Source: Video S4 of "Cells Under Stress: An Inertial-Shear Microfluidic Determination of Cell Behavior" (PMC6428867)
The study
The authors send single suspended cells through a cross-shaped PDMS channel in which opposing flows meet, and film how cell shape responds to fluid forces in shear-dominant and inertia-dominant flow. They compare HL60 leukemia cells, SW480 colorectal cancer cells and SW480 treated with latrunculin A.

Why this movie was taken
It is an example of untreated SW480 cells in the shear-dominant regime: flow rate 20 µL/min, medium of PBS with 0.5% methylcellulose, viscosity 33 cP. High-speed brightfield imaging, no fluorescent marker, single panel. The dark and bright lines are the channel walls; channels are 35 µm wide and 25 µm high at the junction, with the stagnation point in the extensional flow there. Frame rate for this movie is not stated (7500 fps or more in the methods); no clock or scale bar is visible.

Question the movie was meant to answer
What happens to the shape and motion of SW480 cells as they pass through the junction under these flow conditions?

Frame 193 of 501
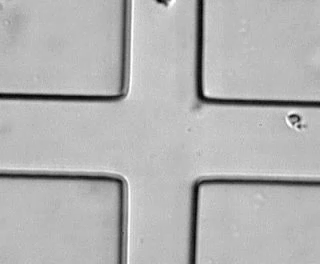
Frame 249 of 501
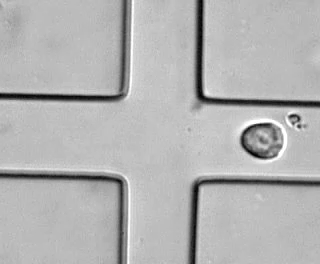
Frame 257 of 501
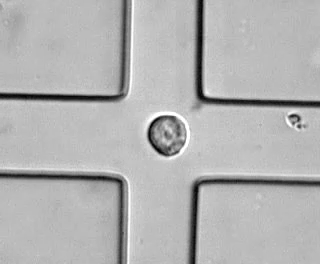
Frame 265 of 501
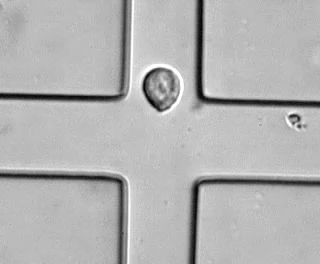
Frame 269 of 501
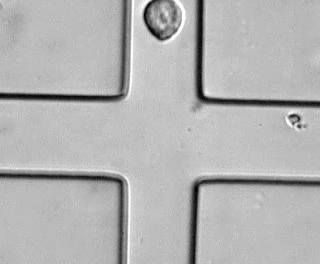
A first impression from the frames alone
The pole facing the stagnation point sharpens while the leading pole stays round. Seen: pointed rears recur in both outlets, clearest in the fourth cell at frames 265-269, and persist into the arm. The second began with a corner there; the third arrived smooth. A symmetric ellipsoid, the simplest expectation, is therefore a poor description. Inference: the rear pole faces the region where fluid, and perhaps methylcellulose chains, have been stretched longest. From established work, bubbles and drops moving in viscoelastic liquids can form cusped rears, so polymer tension on the rear pole is a candidate. Other candidates are the gradient in stretching at the outlet mouth, a softer cortical patch, or a nucleus displaced toward the front.

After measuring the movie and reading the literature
Two cells leave the flow junction pear-shaped
After being stretched where two opposing flows meet, two of six measurable single cancer cells clearly left with a pointed rear and rounder front, a shape that a figure of the same study already shows in another cell type.

What decides the cause cannot be tested here: there is no Newtonian medium of equal viscosity, no nuclear or cortical label, and only six measurable single cells. What follows is a description plus a ranked guess.

The reader said that cells leaving the junction sharpen at the pole facing the stagnation point while the front stays round. I traced outlines and measured curvature at both poles. This is clear in two of six cells: the third (rear 2.12±0.12, front 1.46±0.06) and fourth (2.16±0.07, 1.21±0.01), which leave by opposite exits. The eighth is marginal. The first and ninth sharpen equally at both ends. The second, a spiky cell, ends with the sharper front, and a doublet is reversed. In the two clear cells the point grows during passage, from a rear only slightly sharper than the front in the inlet.

In the companion movie, probably latrunculin-treated cells, rears are sharper in five of seven, but four of these carry a nub, tether, fragment or touching neighbour, and both exceptions have something at the front. One HL60 cell at low flow already had its sharper pole in the inlet; the difference rose in the junction and then fell back. In watery medium the rear was sharper in only three of eleven tracks, none clearly, though cell type, flow and resolution also differ.

An ordinary flow explanation is the most probable. Cell speeds show stretching is uniform to about 40 pixels from the stagnation point and nearly gone by 90, so a large cell leaving the junction is stretched unequally along its length. Several measurements do not fit neatly: the fourth cell starts sharpening inside the uniform zone; size and residence time do not correlate significantly; a ninth cell nearly as large as the third stays symmetric; and small treated cells can have sharp rears. Each cell's own structure probably matters too. Polymer tension is not excluded but has no support: the cell that stayed longest in the junction is symmetric.

The paper names tear-shapes at high viscosity and attributes pointed ends to shear. Its Fig. 4b already pictures a rear-pointed teardrop in an HL60 cell. The figures for SW480 cells plot only deformation index, strain and velocity, and the text, read to the end, does not discuss front versus rear. A review describes strongly asymmetric red-cell shapes for off-centre paths in cross-slots. What is left is a small measurement of a shape the source already shows.

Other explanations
1) Cell heterogeneity or pre-existing shape, about 30% as main cause. For: protrusions decide the sharp pole in the second cell, f305 and f183; slight inlet excess in third and fourth cells; in mmc7 most of the asymmetry is already in the inlet. Against: the growth in third and fourth cells is much larger than the inlet difference.
2) Polymer (methylcellulose) tension at the rear, about 10%. For: MC-PBS is viscoelastic (modelled in PMC11278870); no bias at 1 cP. Against: the first cell, longest in the junction (17 frames), is symmetric; no strand is visible in the main movie. A tail behind one treated cell in mmc6 (f76-88) looks like a membrane tether (inference). Not tested.
3) Imaging or outline artefact, under 5%: both exits, visible by eye.
4) Inlet leading-end narrowing carried over: in the third and fourth cells it fades and does not move to the rear.

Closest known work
Nearest: PMC6428867 itself (opened): same device and medium, tear-shapes attributed to shear, a rear-pointed teardrop pictured in Fig. 4b for one HL60 cell. What is left: front and rear curvature measured in SW480, clear in 2 of 6 cells; a small descriptive addition.
- PMC8471242 (opened, passages), review citing Henon et al. 2014 (not opened): red-cell path through a cross-slot sets the deformation, with highly asymmetrical shapes near corners. Same geometry, no rear point described in the passages read.
- PMC9054269 (opened, passages): HL60 in methylcellulose, ellipsoid at the inlet then bullet in the channel; same principle of position-dependent stress, different geometry.
- PMC11278870 (opened, passages): simulated elasticity of MC-PBS around droplets; bears on the polymer rival, different geometry.
- PMC6346011 (search result only).

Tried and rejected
- Skewness and end-width ratio along the exit axis: confounded by asymmetry already in the inlet (fourth cell ln ratio 0.16 inlet, 0.31 outlet).
- Local parabola curvature: noisy on bumpy cells.
- Correlations with size and residence: not significant, n=6.
- Automatic outlines of touching treated cells: unreliable, replaced by seeded outlines.
- My earlier statement that smooth cells all agree in sign: dropped as a claim, since 2 of the 5 main-movie differences (first and ninth) are within noise and the selection of smooth cells was made afterwards.
- One script failed to run.

